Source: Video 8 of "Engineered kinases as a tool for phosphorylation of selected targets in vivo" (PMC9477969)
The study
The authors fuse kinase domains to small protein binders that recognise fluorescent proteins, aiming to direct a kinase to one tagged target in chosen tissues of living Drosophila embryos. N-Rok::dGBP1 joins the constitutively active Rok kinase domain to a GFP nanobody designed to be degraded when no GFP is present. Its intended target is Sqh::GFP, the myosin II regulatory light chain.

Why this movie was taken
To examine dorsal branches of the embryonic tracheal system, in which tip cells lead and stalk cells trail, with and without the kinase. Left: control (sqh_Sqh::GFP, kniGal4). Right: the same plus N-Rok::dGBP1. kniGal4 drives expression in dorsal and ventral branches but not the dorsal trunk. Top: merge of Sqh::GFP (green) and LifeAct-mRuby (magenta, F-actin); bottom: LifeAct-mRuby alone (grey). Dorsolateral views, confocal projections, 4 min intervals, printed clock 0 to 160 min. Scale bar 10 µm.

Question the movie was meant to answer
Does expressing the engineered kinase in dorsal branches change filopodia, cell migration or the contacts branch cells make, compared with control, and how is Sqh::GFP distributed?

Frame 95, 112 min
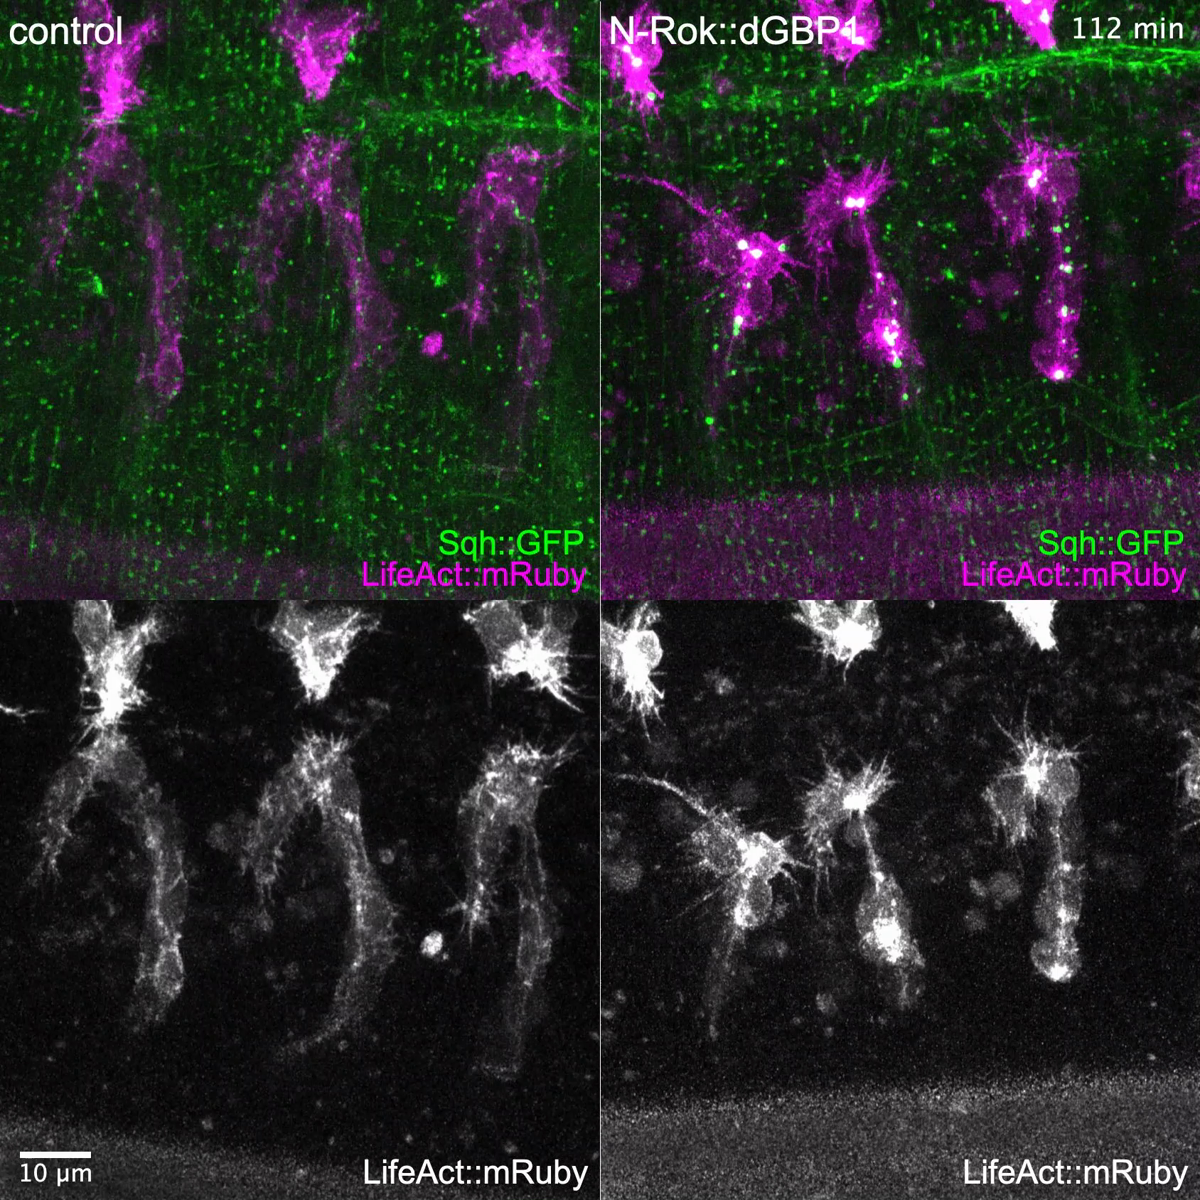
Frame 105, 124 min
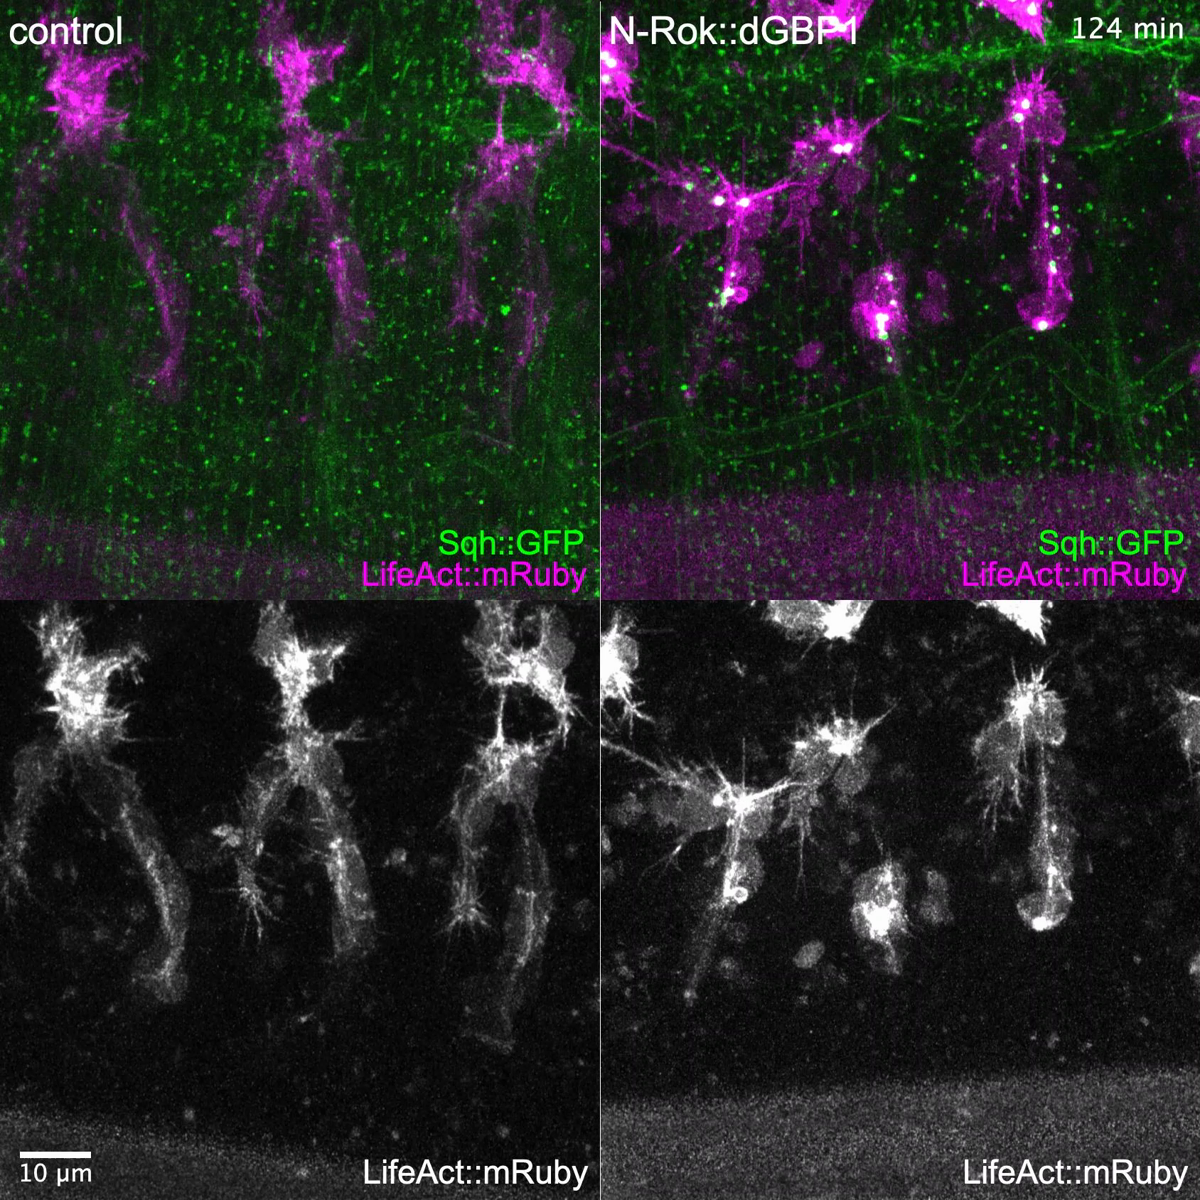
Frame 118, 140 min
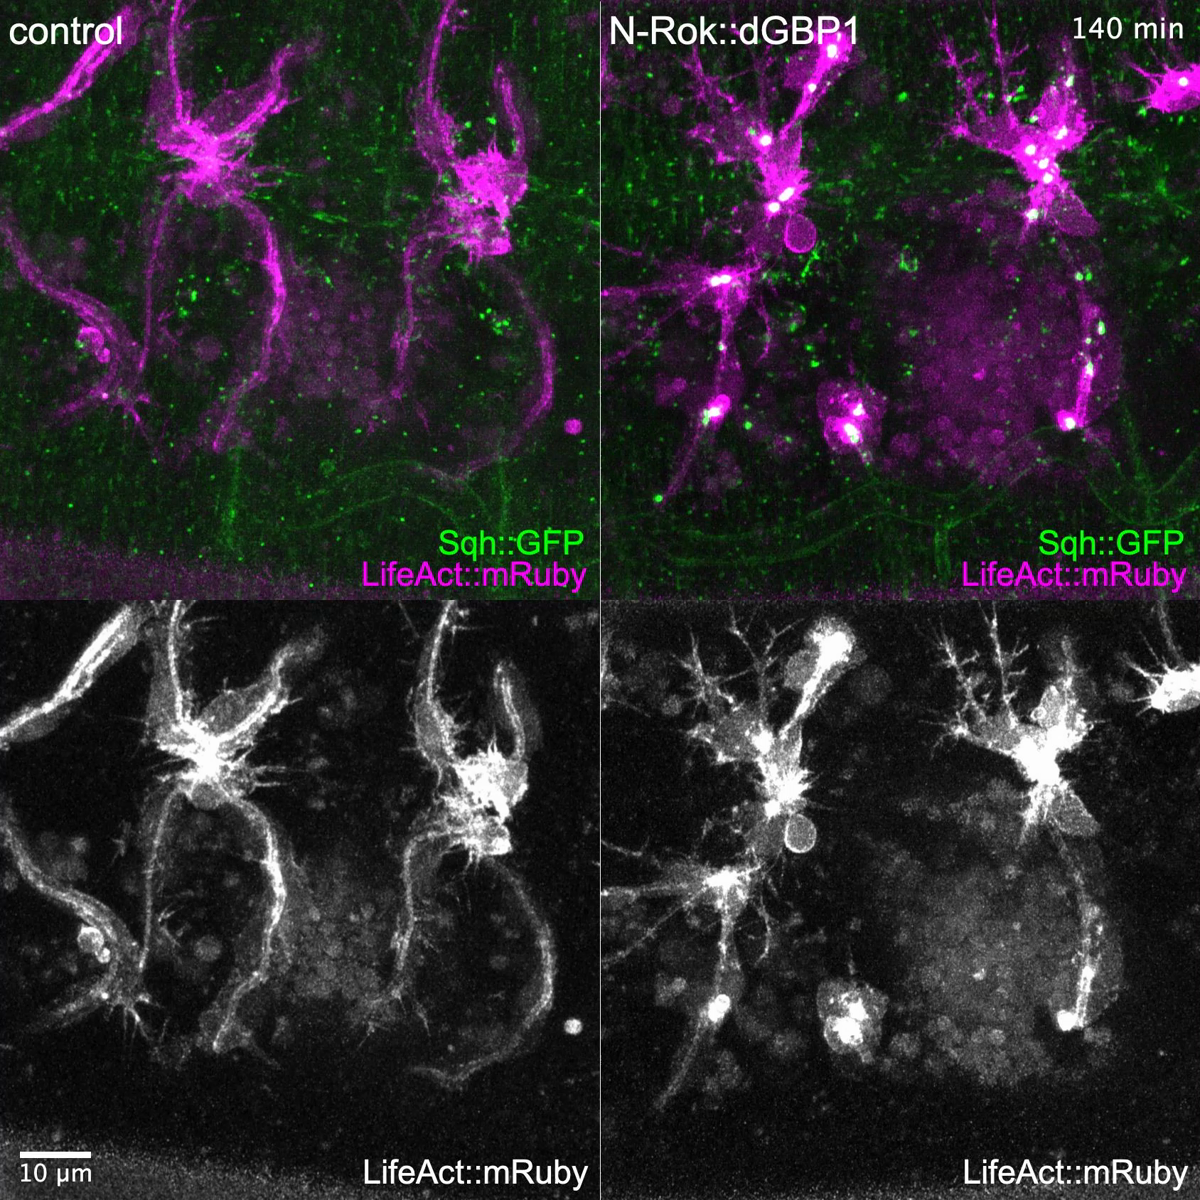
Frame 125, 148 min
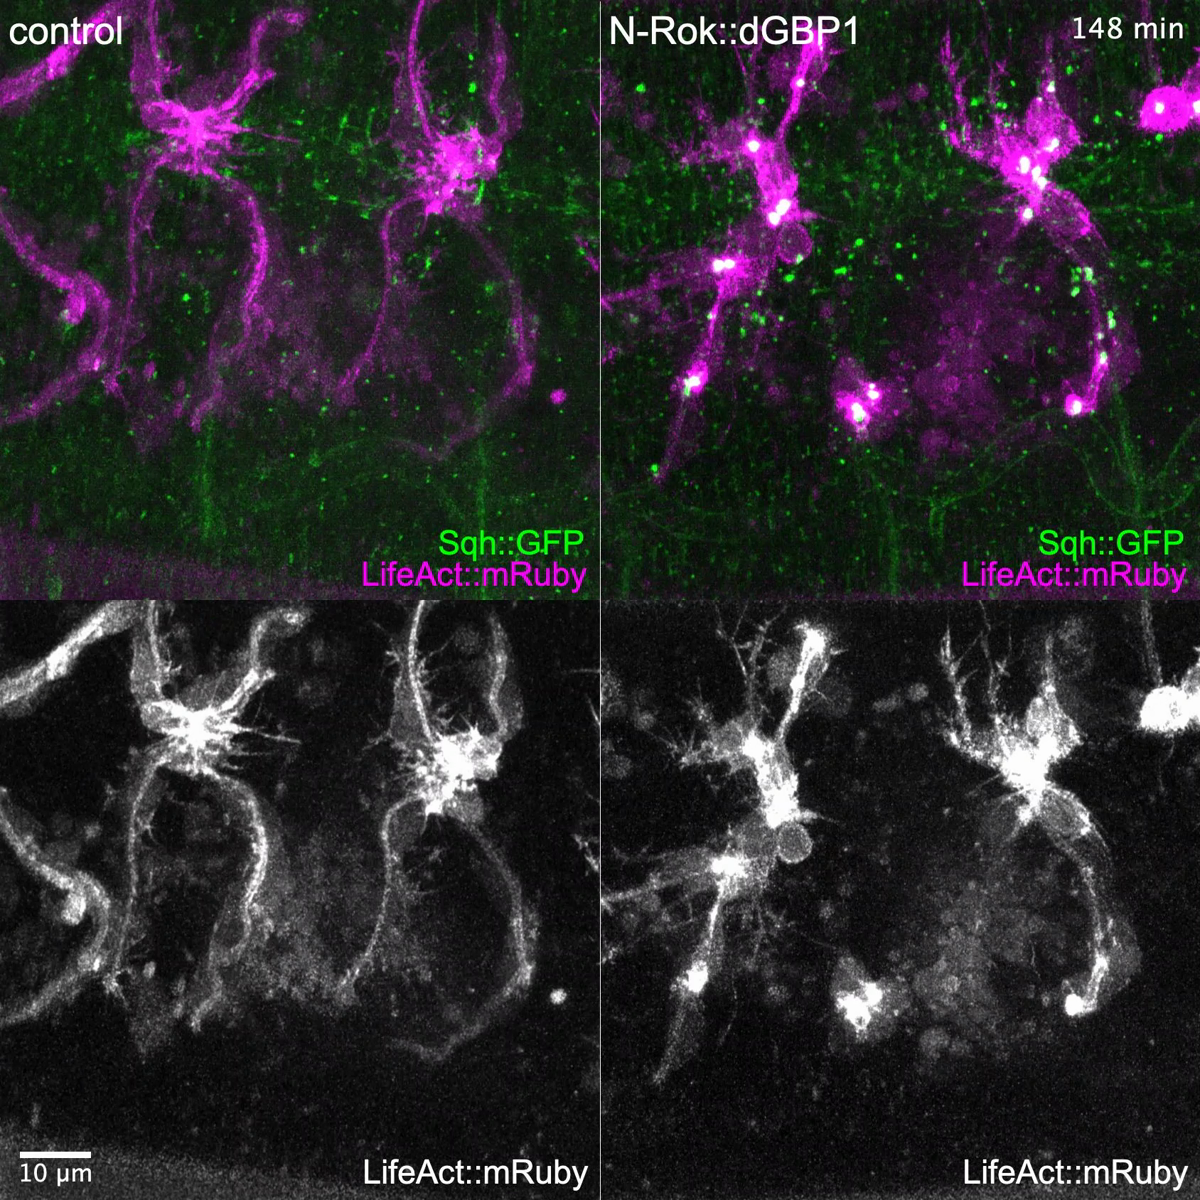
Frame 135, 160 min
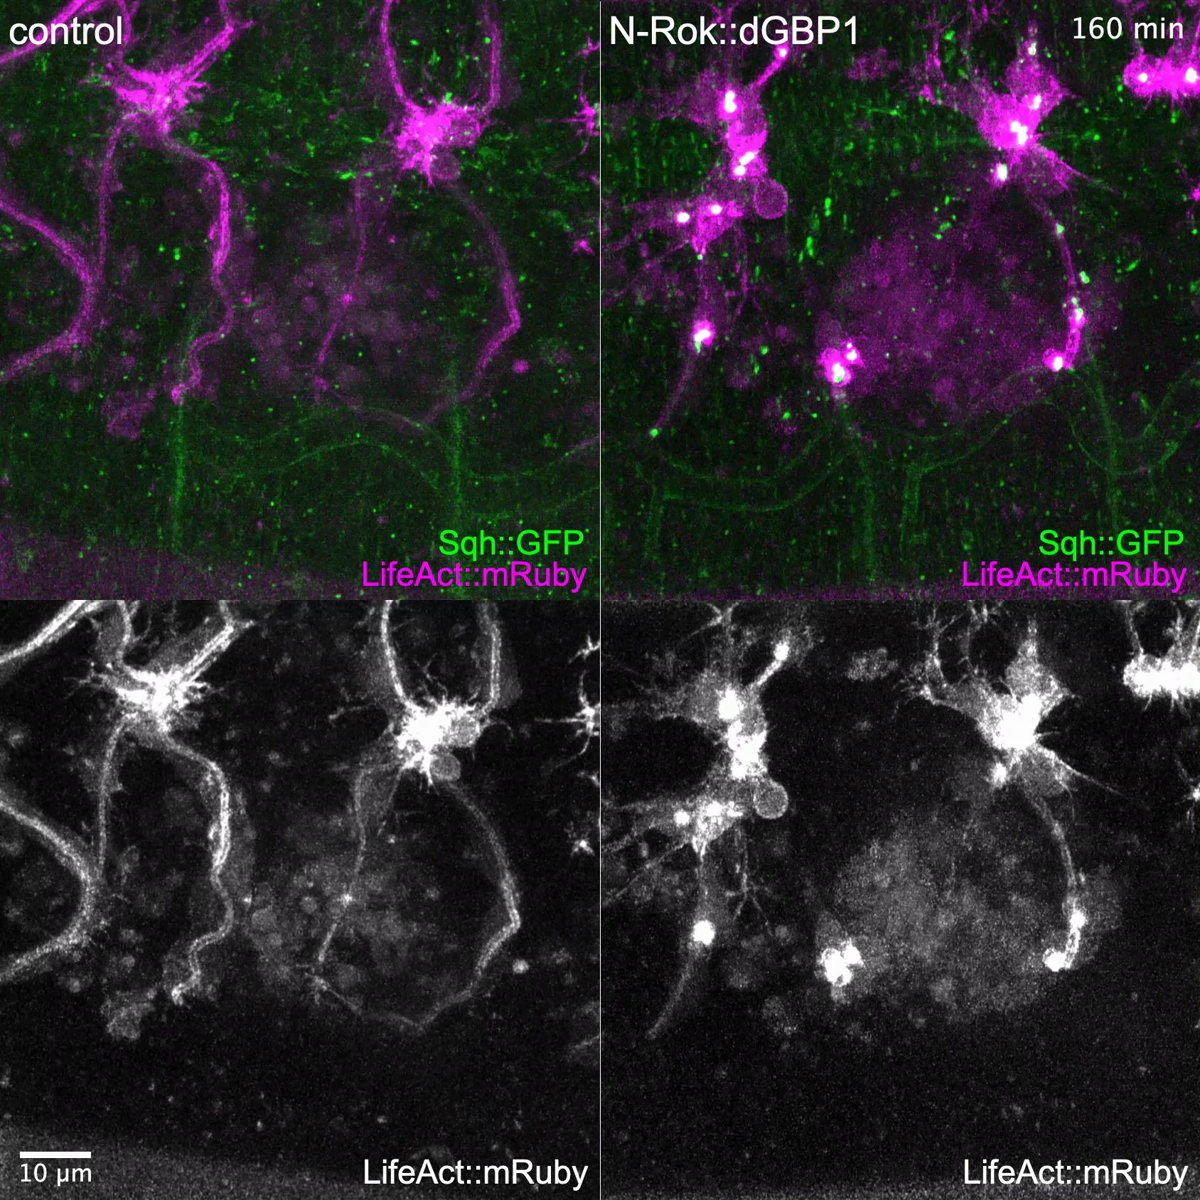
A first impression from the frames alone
Possible stalk swap: the orphaned tip lines up with cells from the neighbouring segment's branch. Seen: around the time the middle tip loses its own stalk, the anterior group's F-actin spike again reaches it (124 min). From 140 min the anterior group lies directly against the rounded body behind that tip, so tip, anterior group and its ventral focus form one column while the original stalk sits alone. Inference: repeated lateral contacts may let cells of two segments rewire into a chimeric branch whose tip and stalk have different origins. Projection overlap and the abrupt view change at 140 min are serious alternatives.

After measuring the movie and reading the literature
A tip without its stalk joins neighbouring branch
In one fly embryo making an overactive myosin kinase, the leading cells of one air-tube branch break from their own stalk and come to rest against the next branch; the authors had already marked and counted both defects, and this movie cannot show whether the two branches become one tube.

In each segment of the fly embryo a dorsal air-tube branch is led by two tip cells that pull a stalk behind them and meet a partner from the other side. Here the branches express a kinase that over-activates myosin. The first reader saw the middle branch lose its stalk, line up with the branch in front, and asked whether a tip had gained another segment's stalk.

The tests that would settle this, z-sections, cadherin at the contact and a shared lumen, cannot be run on this movie. What follows is one event in one embryo.

The visible events are real. LifeAct linking the middle tip to its own stalk fell from 118 grey levels at frame 85 to background (19-34) in 11 of 11 sampled frames from 101. The remnant rounded up, alone. The link to the anterior group was 72-109 in the same 11 frames, about 40 minutes, and their myosin foci drew from 19.2 to 7.8 µm apart. A pair not in contact reads 18-26, an intact kinase branch 55-82, and three control branches keep their own link above that to neighbours. The view changes at frame 118, and about half of the later horizontal alignment coincides with it; approach nevertheless occurs on both sides.

Several results limit or oppose a rewiring story. The neighbour link was weakest, 38-62, just before and at detachment, so pulling by the neighbour is not shown to be the cause. The anterior group appears to keep its own tip cells between the orphan tip and the anterior stalk, which makes this tip-to-tip clustering rather than a swap (inference). No bright myosin focus marks the contact at 118-128. In the other direction, the reading is ambiguous at 131-135 and an anterior focus moves nearer the contact. Contraction as the cause is untested.

The source reports this. It counts contact with adjacent branches (16/104) and detached tips (10/104), citing Video 8 for both, and says some branches clustered with a neighbour and contacted the contralateral partner together. Figure 6b follows this very branch, with arrow and arrowheads on these events. I found no second case in V10 or V9. Lateral fusion of dorsal branches across segments is known from Rab knockdown larvae.

Conclusion: observation confirmed and already published; the chimeric-tube reading is untested, about 10%.

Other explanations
Mutually exclusive with the best explanation; total 1.
1. True chimeric branch, with junctions and eventually shared lumen: 0.10. For: link in 11/11 frames over about 40 min, closer with time; a focus nears the contact at 131-135; lateral anastomosis of neighbouring dorsal branches exists. Against: the anterior group seems to keep its own tip cells, so it would be tip-to-tip joining and not a stalk swap; no bright focus at the contact in 4/4 frames 118-128 (weak test).
2. Overlap at different depths without physical contact: 0.10. For: projections, view change at frame 118. Against: spike contact at frame 105 and continued approach before the cut.
3. Column wholly made by the view change: 0.01. Against: approach before and after it.
4. Normal behaviour: 0.01. Against: 3 control branches keep stalk link above neighbour link in 3/3 frames; source controls 44/46 normal.

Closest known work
PMC9477969 (source, opened): same branch and movie, both defects counted, clustering with the neighbour and a shared partner described. What is left as new: only the untested idea of a chimeric tube.
PMC7056964 (opened, passages): Rab-knockdown larvae with dorsal branches fused laterally to the adjacent segment's, sometimes also to a contralateral one. Same: cross-segment joining. Differs: larval end state, other perturbation, no tip detachment in the passages read.
PMC4832058 (opened, passages): normal tip contacts accumulate E-cadherin, surpassing the tip-stalk level within 20 min; the test missing here.
PMC5117212 (opened, passages): tip-cell fates; no detachment onto a neighbour in passages read.

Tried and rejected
Cut as sole cause of alignment: rejected. Lateral pulling as cause of detachment: not supported; link is 38-62 just before and at it. Sqh focus as junction proxy: none at 118-128, ambiguous at 131, uninformative at 135. Rigid and scaled fits across the cut: 2-4 µm residuals, so positions were not merged. Duration corrected: the contact after detachment lasts about 40 min in the movie. Link measure checked against non-contact pairs, an intact kinase branch and controls: it separates them. V10 and V9: no second case. V7: cannot resolve. Searches 19-21, 27, 28: no detached-tip-to-neighbour case outside the source in titles and openings.

